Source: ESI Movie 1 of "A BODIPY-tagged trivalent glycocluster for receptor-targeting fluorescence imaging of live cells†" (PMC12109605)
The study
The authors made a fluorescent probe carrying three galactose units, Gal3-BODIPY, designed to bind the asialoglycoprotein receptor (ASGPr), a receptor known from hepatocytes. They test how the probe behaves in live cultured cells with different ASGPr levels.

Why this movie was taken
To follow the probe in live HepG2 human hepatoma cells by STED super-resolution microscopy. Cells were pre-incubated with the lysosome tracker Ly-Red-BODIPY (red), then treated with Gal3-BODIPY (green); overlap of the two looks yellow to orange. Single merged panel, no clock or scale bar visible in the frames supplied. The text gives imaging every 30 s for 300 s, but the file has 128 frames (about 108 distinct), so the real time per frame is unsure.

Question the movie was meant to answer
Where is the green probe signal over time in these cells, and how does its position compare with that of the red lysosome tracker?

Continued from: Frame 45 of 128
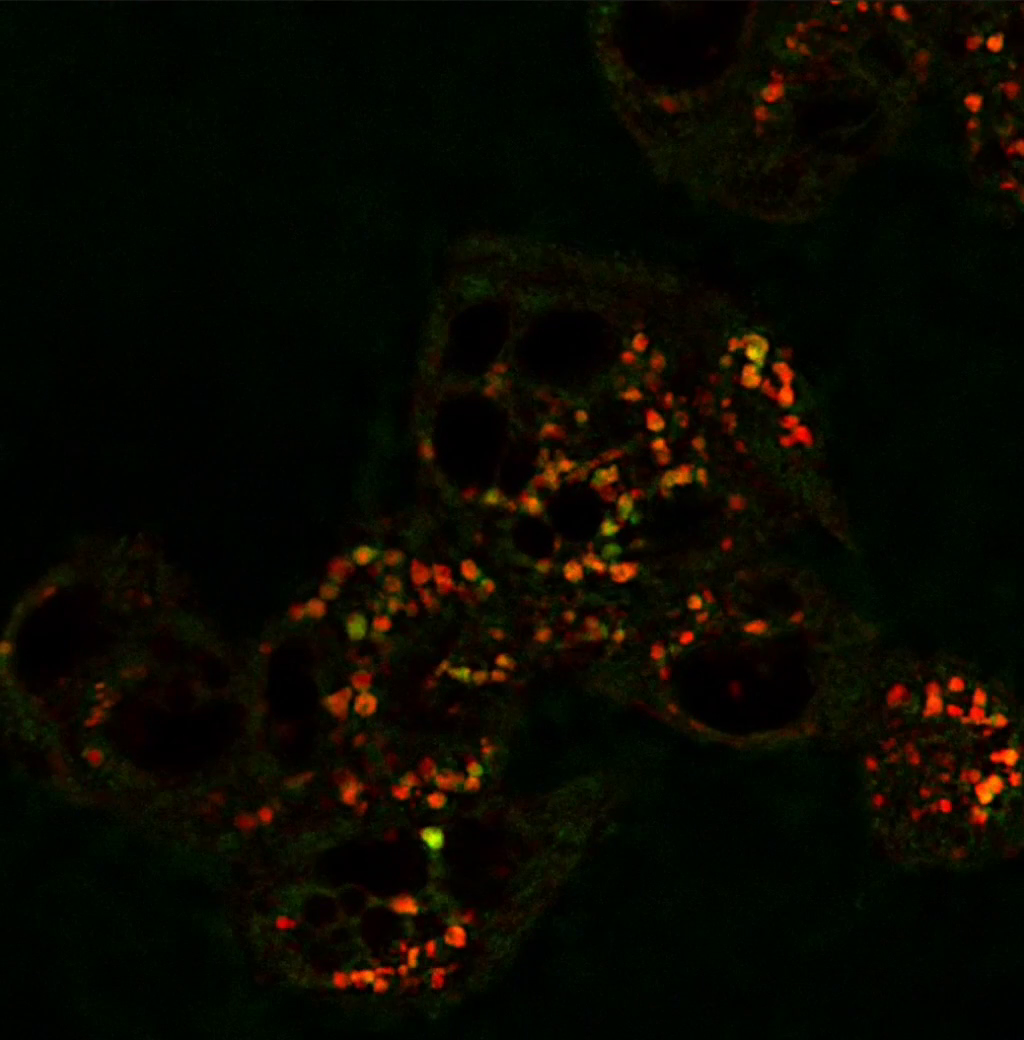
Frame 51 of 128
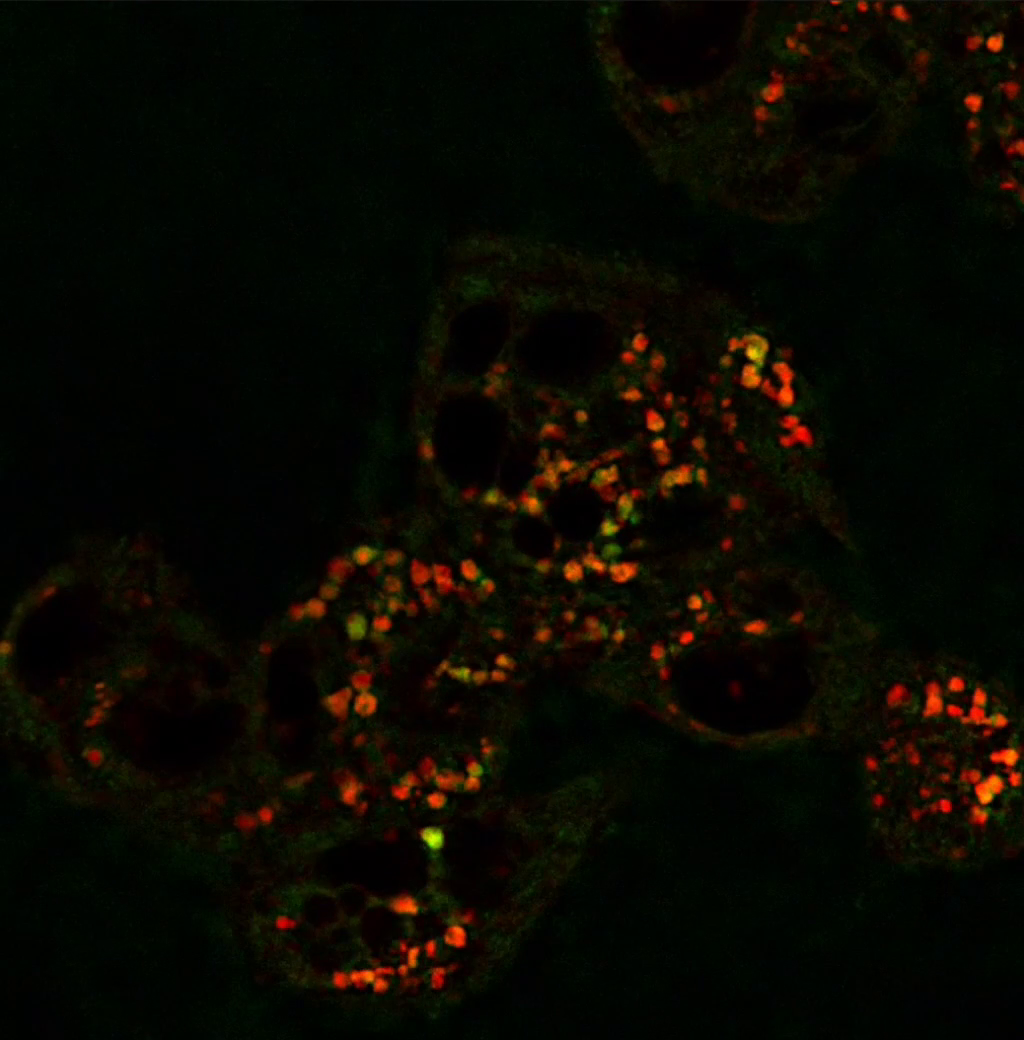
The cells show no resolvable change over this interval. Every compartment, down to the smallest puncta, keeps its position and its balance of Gal3-BODIPY to Ly-Red-BODIPY, so this is again most likely one held image and says nothing about whether uptake has slowed.

The held state does show how unevenly neighbouring cells have loaded. The central cell and the group to its left hold many mixed compartments. The leftmost cell has only a few puncta; those beside its nucleus are mostly tracker-rich, but one at its outer margin is clearly mixed. The rightmost cell has many lysosomes, but most remain tracker-rich, with a lower share of probe than elsewhere. Differences in surface ASGPr or endocytic rate could explain this, as could the level at which the focal plane cuts each cell.

Within the left group, a probe-rich rounded body sits close to tracker-rich puncta, so closeness alone has not equalised the two dyes. That fits separate membrane-bound compartments, though a lipid droplet holding BODIPY is still possible for that body.

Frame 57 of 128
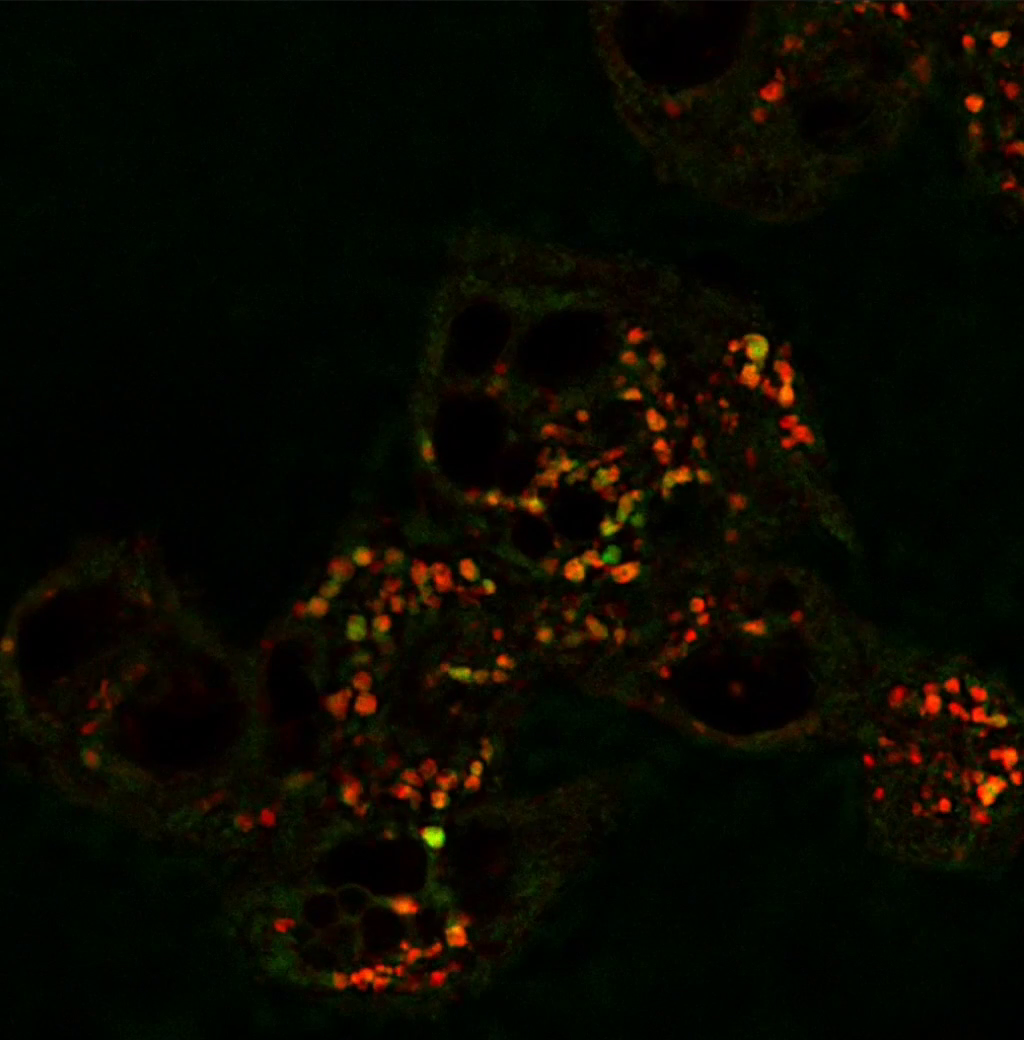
The probe-dominated body beside the central cell's puncta regains its Gal3-BODIPY signal in nearly the same place, with little Ly-Red-BODIPY. This weakens my earlier suggestion that its dimming meant cargo passing to its neighbours; movement through the focal plane explains the loss and return more simply. Whether it is an endosome or a probe-holding lipid droplet remains open.

Elsewhere, probe gains are local and small. More puncta in the group to the left are mixed, and one tracker punctum in the leftmost cell turns mixed too. The large vesicle at the central cell's edge still shows a probe-rich interior under a tracker-rich cap, but both of its signals fall. Slow endosomal delivery fits this, while the typical balance in the central cell hardly moves. The rightmost cell stays tracker-rich.

Sharper outlines around the lower cell's dye-free vacuoles and fainter small puncta in the rightmost cell suggest that focus shifted as well. Everything changes with one new image and then holds, so the course within the interval cannot be followed.

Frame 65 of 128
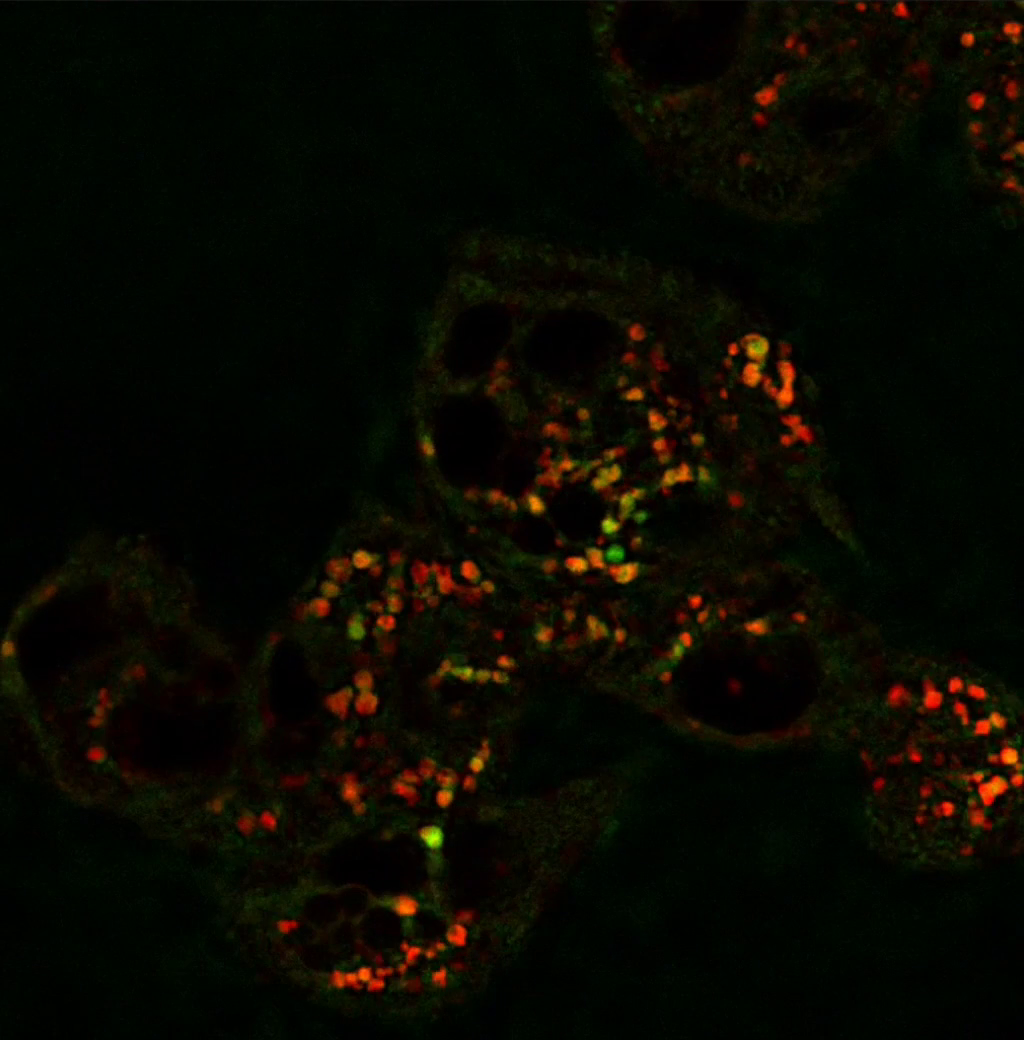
The cells redistribute probe-bearing compartments more than they add to them. In the cell between the central and rightmost cells, a short, probe-rich structure appears among Ly-Red-BODIPY puncta at the nuclear edge. It could be an endosome or tubule arriving in the perinuclear lysosome cluster, or one already there that came into focus; it shows only at the end of the interval.

The probe-dominated body in the central cell stays bright, shifts only slightly and still holds little tracker, despite touching mixed puncta. It has therefore not visibly fused with a lysosome, but this does not separate an endosome from a lipid droplet.

Gal3-BODIPY's share does not rise everywhere. Several puncta in the left group look more tracker-dominated, as does the punctum in the leftmost cell, so its earlier mixed signal is weak evidence of delivery. Focus changes or exchange between compartments could explain this. The rightmost cell's lysosomes rearrange but stay tracker-rich.

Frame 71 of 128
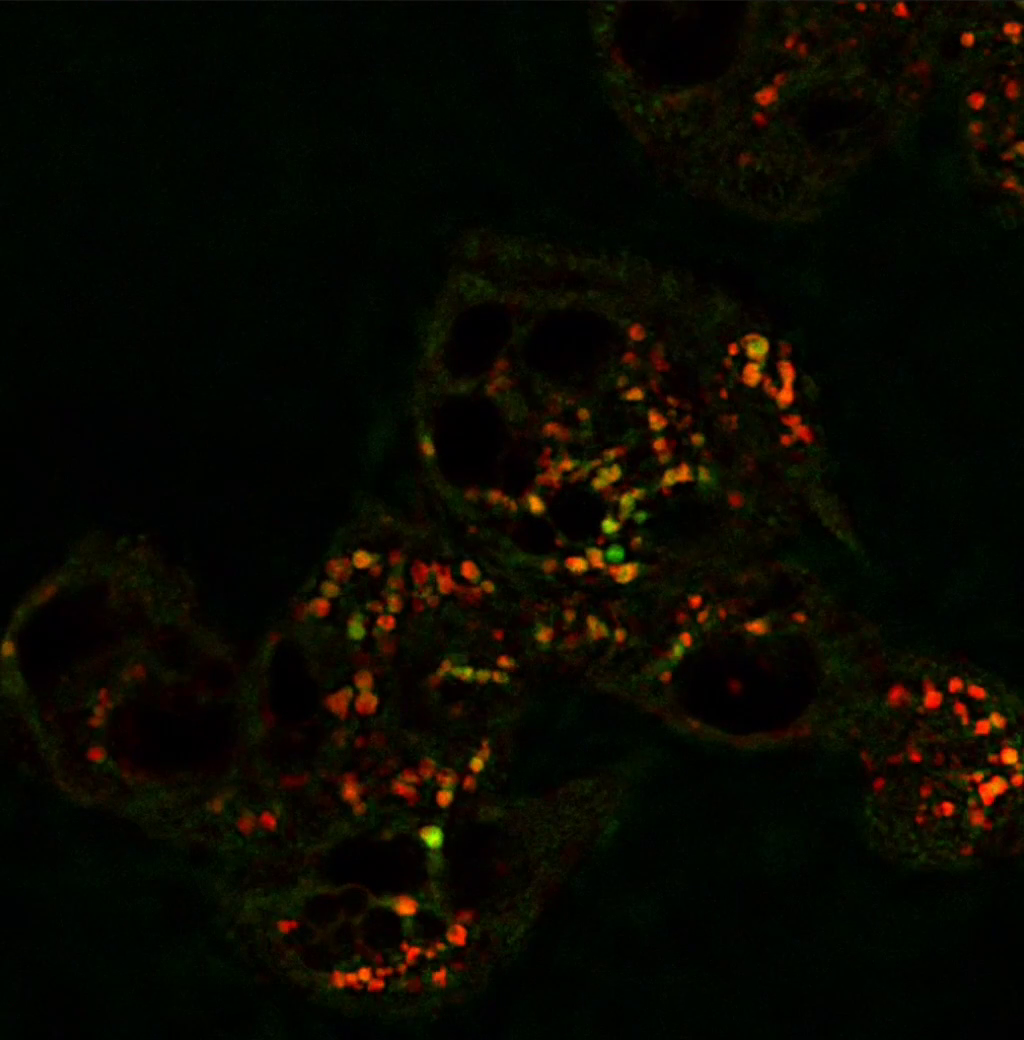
The cells show no resolvable change over this interval: even the smallest compartments keep their places and their balance of Gal3-BODIPY to Ly-Red-BODIPY. This again looks like one held image, so it says nothing about whether uptake or lysosome transport has slowed.

The held state helps to sort the dark areas. In the cell between the central and rightmost cells, the large oval area contains a faint tracker spot, probably a nucleolus weakly binding the dye, which marks this area as a nucleus. The central cell's sharply rounded dark areas lack such a spot, which fits vacuoles, though a nucleolus could lie out of plane.

In the left group, several mixed puncta form a short beaded row. They could be endosomes and lysosomes lined up along a microtubule or squeezed beside a larger organelle, but without visible movement neither can be confirmed.

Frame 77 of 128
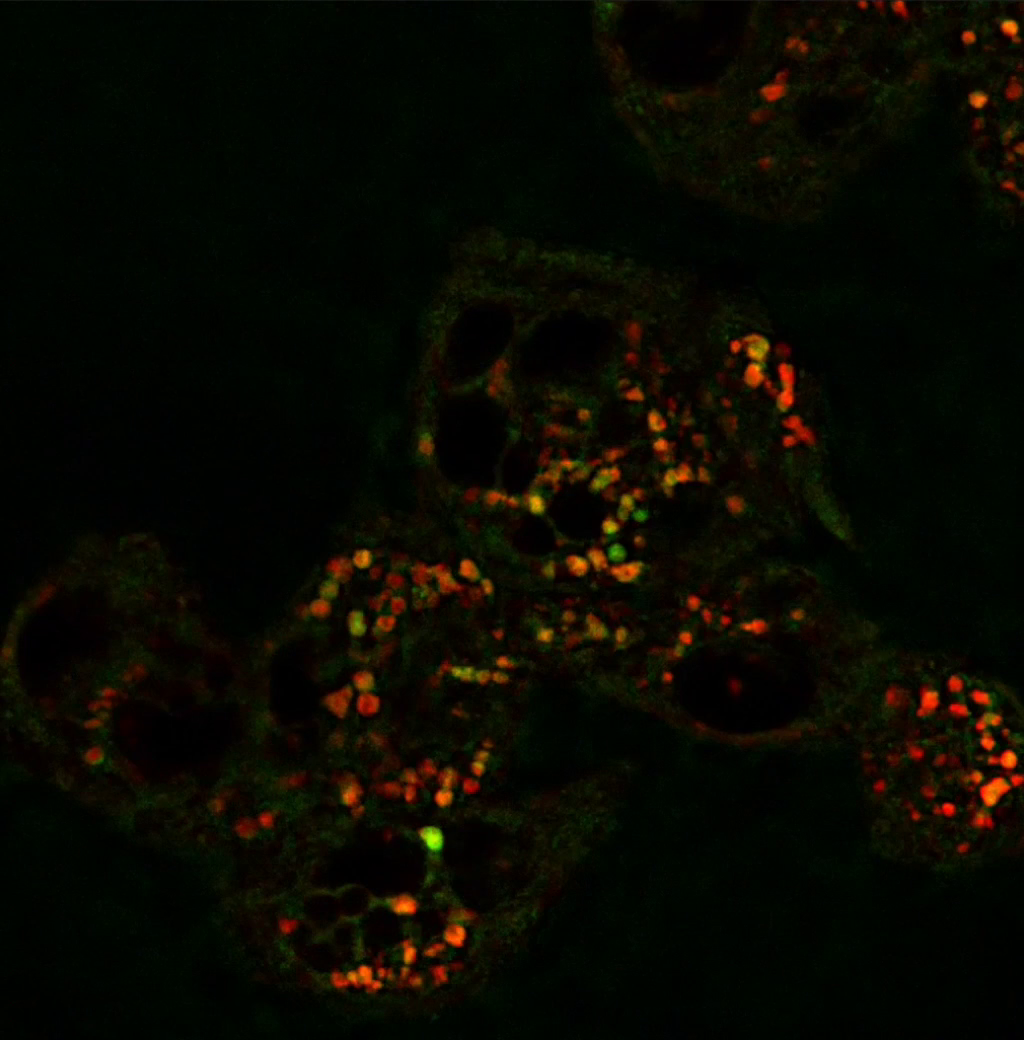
The central cell broadens its thin, tapered margin facing the rightmost cell, and this margin now carries more Gal3-BODIPY haze but no lysosomal puncta. Probe on the surface membrane or in unresolved endosomes of a spreading lamella would fit, but so would the focal plane catching more of that thin edge. Sharper outlines around the lower cell's dye-free vacuoles suggest focus did shift.

Beside the central cell's vacuole, a second small probe-dominated body becomes clearer while the larger one dims slightly, and both remain low in Ly-Red-BODIPY. A tracker punctum near the outer side turns more mixed, as does one in the leftmost cell, whose balance has already fluctuated.

The short probe-rich structure at the neighbouring cell's nuclear edge has largely gone, so it was transient or briefly in focus, not a lasting arrival. The left group's beaded row persists, so it is not cargo caught in rapid transit. Everything changes in one step, then holds.

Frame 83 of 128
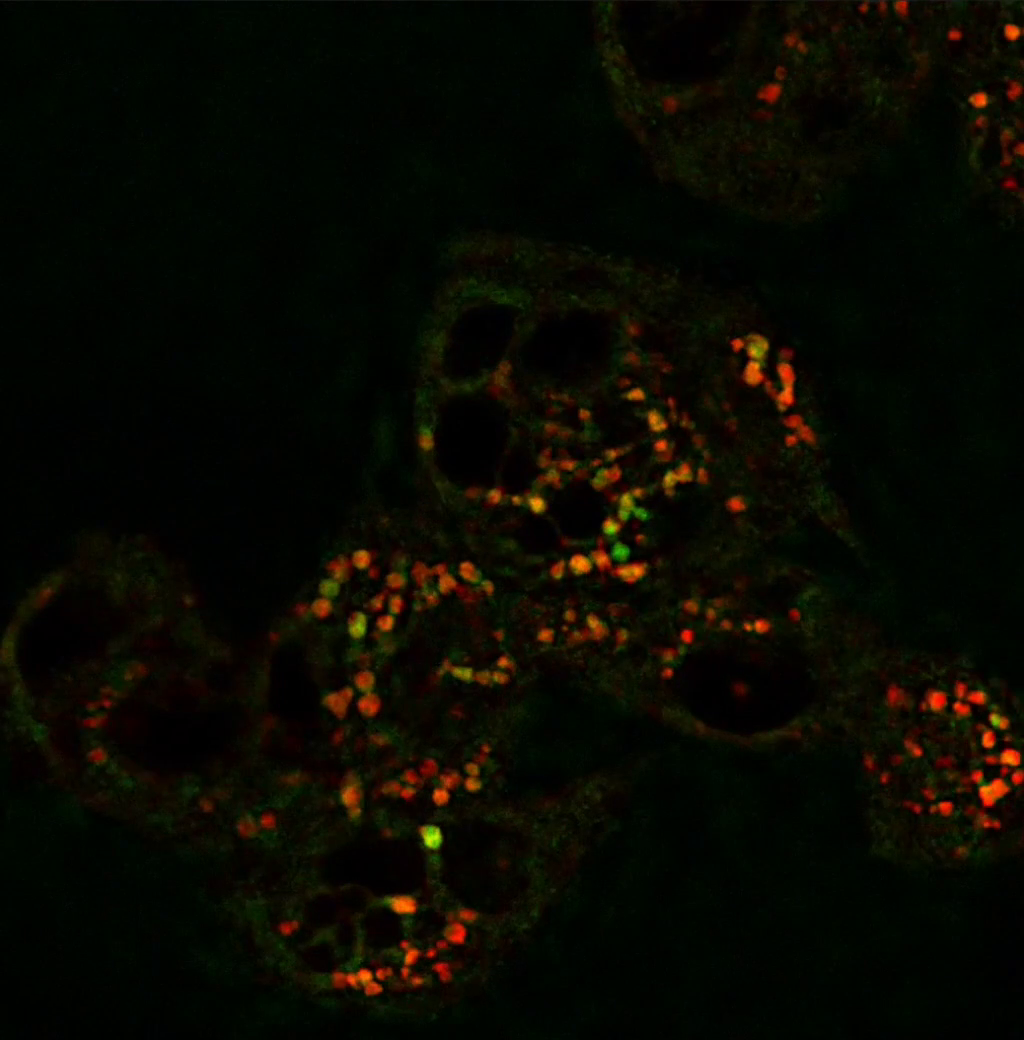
The central cell loses the probe-bearing broadening of its margin facing the rightmost cell: the edge is thin and faint again, so my reading of a spreading lamella now looks weak, and a brief ruffle or focus shift is more likely.

Beside its vacuole, the larger probe-dominated body brightens, and the smaller one now appears as an irregular cluster touching mixed puncta. That clustered, uneven outline fits endosomes gathering or tubulating better than a single round lipid droplet, though several small droplets could look similar. Both remain low in Ly-Red-BODIPY, so no mixing with lysosomal content is visible.

In the rightmost cell, one punctum among the tracker-rich lysosomes now carries a strong share of Gal3-BODIPY, either newly delivered or moved into the plane. Elsewhere probe does not accumulate: the leftmost cell's fluctuating punctum and several puncta between the central and left groups swing back toward tracker. Everything changes in one step, then holds.

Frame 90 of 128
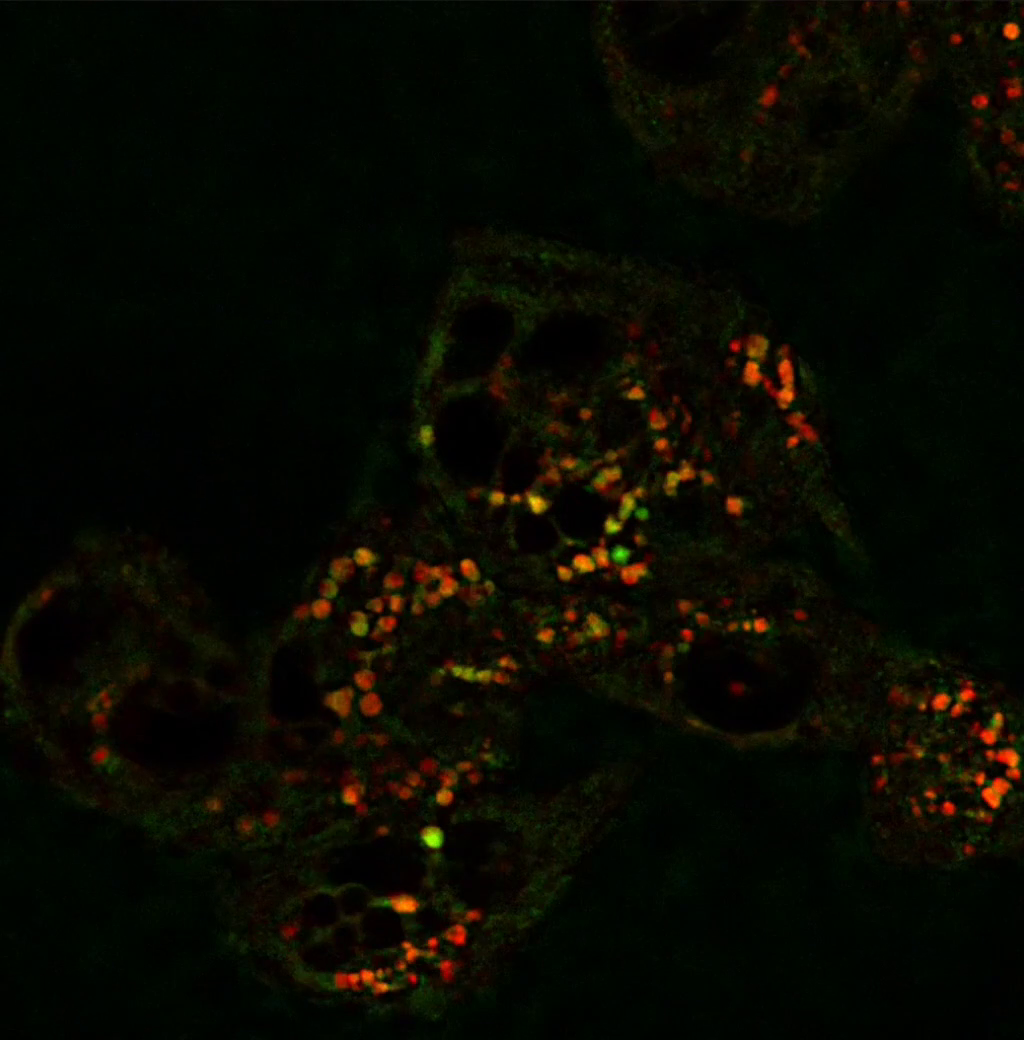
Gal3-BODIPY takes a larger share of several lysosomal compartments in the central cell and the group to its left. Ly-Red-BODIPY puncta bordering the central cell's vacuole and one at its outer margin become more mixed, as does the left group's beaded row. Continued endosomal delivery would fit, though tracker is also dimming slowly, which produces part of the shift.

The exchange is not one-way. The large vesicle at the central cell's edge loses both dyes and swings back toward tracker, and a probe-rich body in the left group dims but stays distinct and mixed. Sharper walls around the lower cell's vacuoles suggest that focus moved too.

The smaller probe-dominated body now looks like a compact round spot beside a chain of mixed puncta, weakening my suggestion of gathering or tubulating endosomes. Its larger neighbour brightens at the end of the interval. Both still hold little tracker, so lipid droplets remain possible. Changes come in two steps separated by a held image.

